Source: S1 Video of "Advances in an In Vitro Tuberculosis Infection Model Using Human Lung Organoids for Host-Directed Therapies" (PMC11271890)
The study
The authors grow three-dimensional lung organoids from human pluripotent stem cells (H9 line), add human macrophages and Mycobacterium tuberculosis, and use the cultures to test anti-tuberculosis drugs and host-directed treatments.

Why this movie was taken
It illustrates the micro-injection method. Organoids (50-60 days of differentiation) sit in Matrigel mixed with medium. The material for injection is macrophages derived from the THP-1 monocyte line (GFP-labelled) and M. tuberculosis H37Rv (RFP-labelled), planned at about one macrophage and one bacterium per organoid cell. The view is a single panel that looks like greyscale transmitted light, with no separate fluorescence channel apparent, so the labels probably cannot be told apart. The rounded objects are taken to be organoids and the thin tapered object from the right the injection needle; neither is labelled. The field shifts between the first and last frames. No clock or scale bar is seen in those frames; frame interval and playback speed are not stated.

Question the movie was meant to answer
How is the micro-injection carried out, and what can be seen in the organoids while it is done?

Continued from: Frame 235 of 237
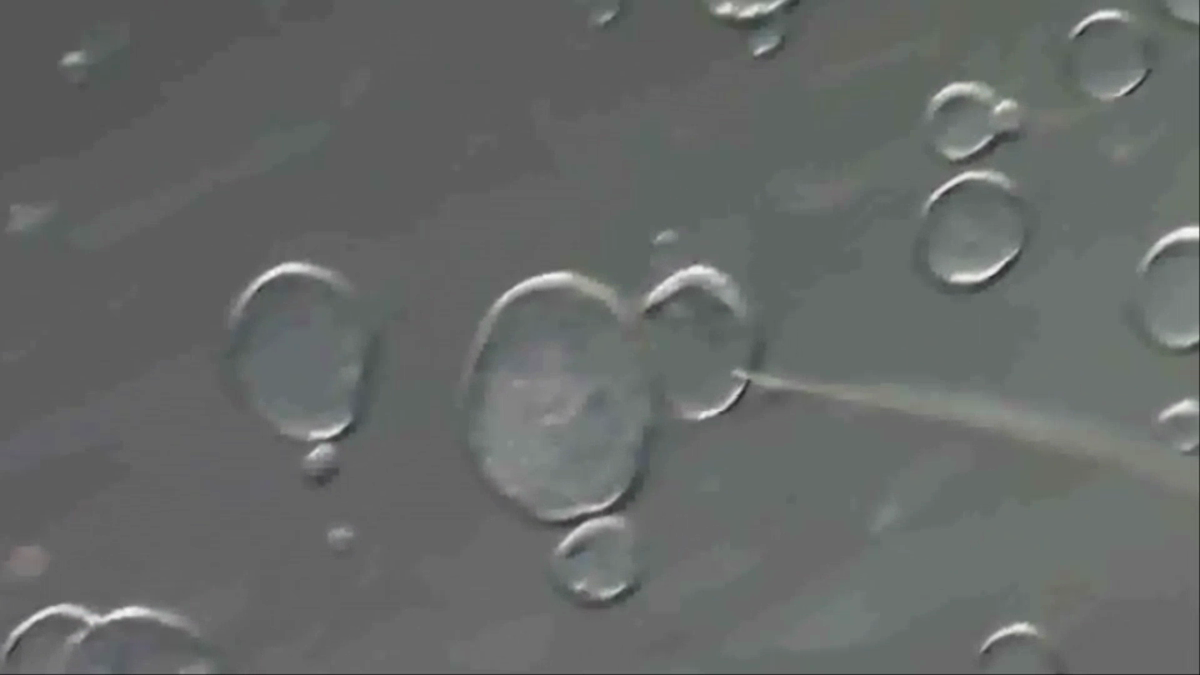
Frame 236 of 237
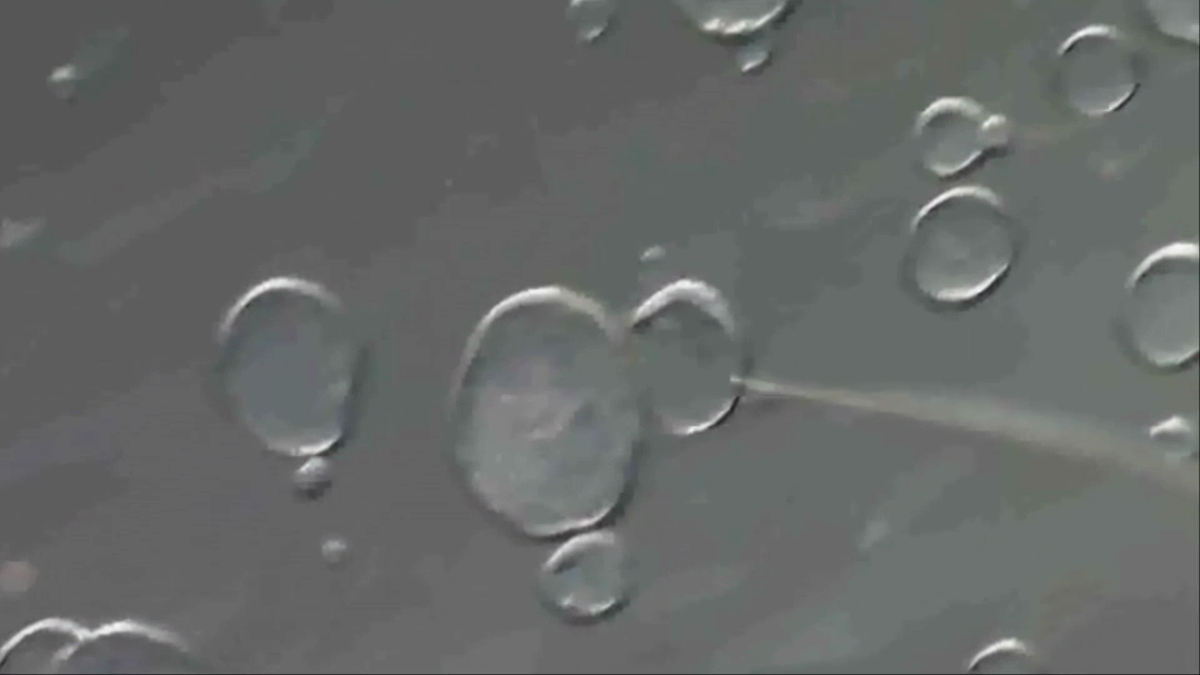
The injected organoid ends the sequence with no visible response of its own. Its length, width and central grains hold steady while the culture takes another step, and near and far organoids shift with it by about the same amount, so the dish or stage is still carrying the gel as a block. No particles appear outside its rim, so the puncture has not leaked grossly since the needle left, though a slow leak or later resealing cannot be judged over so few frames.

The abutting neighbour's side wall slides further back along the shaft, leaving the tip only just inside its outline. That wall keeps its curve and pace without tenting, which again modestly favours a needle lying above or below it. The tip moves about a third as far as the culture, in the same direction, more clearly than before; weak drag from the gel or handling of the needle could do this. The neighbour neither swells nor gains grains, so nothing suggests a second injection.

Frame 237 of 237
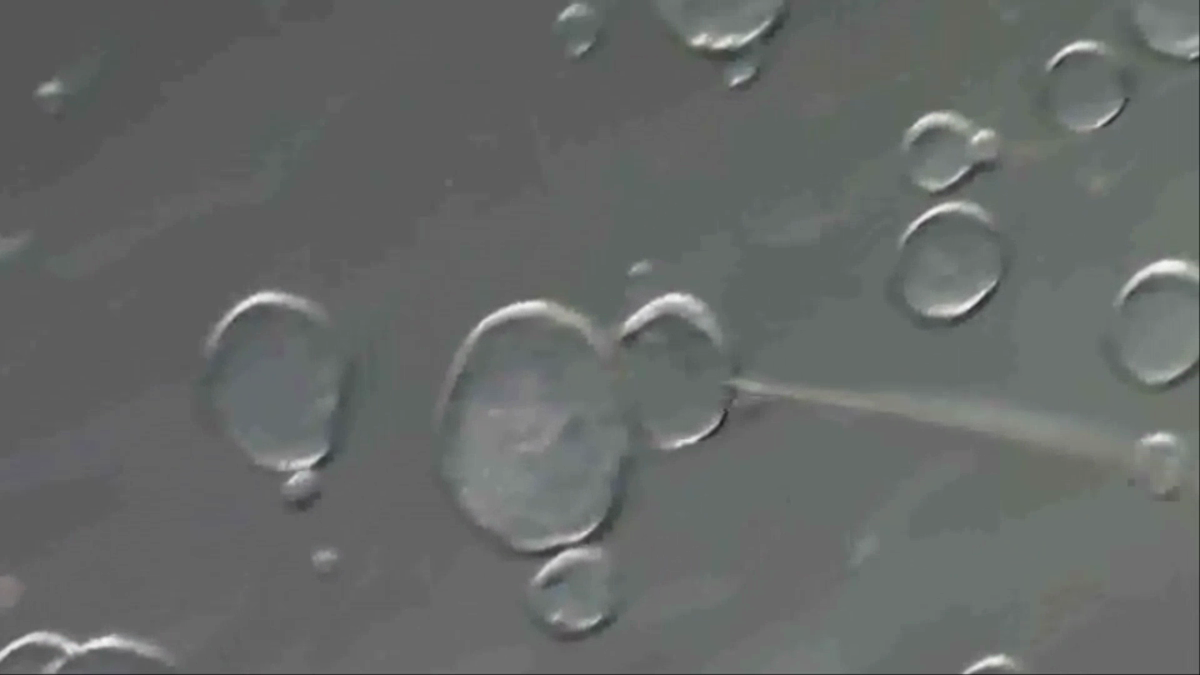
The injected organoid finishes the movie still inflated and still holding its grains: its length and width stay the same to within about 1% as the whole culture takes another step past the needle. No particles appear outside the rim. Stage or dish movement still explains the shared shift.

The abutting neighbour slides further back along the shaft, so the tip now lies almost at its rim. Its wall keeps a smooth curve and is not pulled out toward the needle, which again fits a shaft at another depth. A small cyst near the thicker part of the needle now overlaps the shaft, yet stays rounded and keeps moving, so that blurred part of the shaft probably passes above or below it. The tip again follows the culture only partway.

Overall, the movie supports a wall that tolerates puncture, swelling and withdrawal without collapse. It does not show which particles are macrophages or bacteria, whether the hole fully seals, or whether infection follows.

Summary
Human lung organoids in this gel are closed epithelial cysts, so the needle must cross the wall to place material in the airspace-like lumen. No clock is visible, so times are frame numbers. The needle starts at the entry wall (frame 1) and reaches the lumen's centre by frame 14. The organoid swells until about frame 90, by roughly an eighth to a seventh in width and length, shrinks partly as the needle is pulled back (about 92–110), swells again by frame 131, then creeps up to a peak near frame 191, about a sixth larger than at first in each direction. The separate far-side organoid barely changes size. Injected fluid probably stretches the wall; in intestinal organoids, dye injection expands the cyst in the same way [PMC13252844]. Grains appear at the tip from about frame 113, build up until about 191 and remain in the lumen afterward.

During withdrawal (frames 191–221) the cyst shrinks, probably as recoiling epithelium and gel drive fluid out around or into the needle. After probable exit by frame 228 it stays stable and uncollapsed to frame 237, near its starting size. The late shared movement of the organoids is dish or stage movement.

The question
The movie answers this partly. The procedure is clear: the needle enters one organoid through its side wall (frames 1–14), advances (14–90), pulls back (about 90–110), probably advances again while visible material begins to appear (about 110–131), holds nearly still while more material builds up (131–191) and withdraws (191–228). The culture then slides past it (228–237), perhaps to reach another target. The organoid visibly swells, gains grains, shrinks and keeps a closed outline without collapse. Penetration is best supported by grains arriving in the lumen and by slow growth of this cyst alone while the needle is still. The movie cannot distinguish macrophages from M. tuberculosis or debris, count the dose, or show survival, uptake or infection. It also cannot exclude slow leakage or confirm that the puncture resealed.

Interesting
First, the swelling is almost fully reversible and follows the needle: the cyst grows with each advance, shrinks with each retreat and is near its starting size by frames 209–237. The epithelium and gel may act as an elastic container, but a needle that flattens the cyst or drags the gel could add to the effect, since small bodies beyond the far wall often move farther than that wall. I am fairly confident of the size change, less so of the cause. Z-stacks with a membrane marker, pressure readings and a needle advanced without injecting would test it.

Second, grains stay while volume falls, so fluid may escape where particles do not, or grains may sit in mucus or on the wall. Confidence is moderate, because single cells or bacteria could leak unseen. Co-injecting dye and beads of several sizes, then imaging for hours, would measure retention and sealing.

Third, the abutting neighbour lengthens by about 7–8% as the injected cyst swells, then returns to its first length or slightly below by frames 209–221, without visible grains. Contact could transmit strain, or the lumens could be connected; it does not follow the slow growth at frames 131–191, which argues against a freely open connection. Confidence is low, as a focus change could mimic this. Dye injected into one cyst during confocal imaging would separate these explanations.

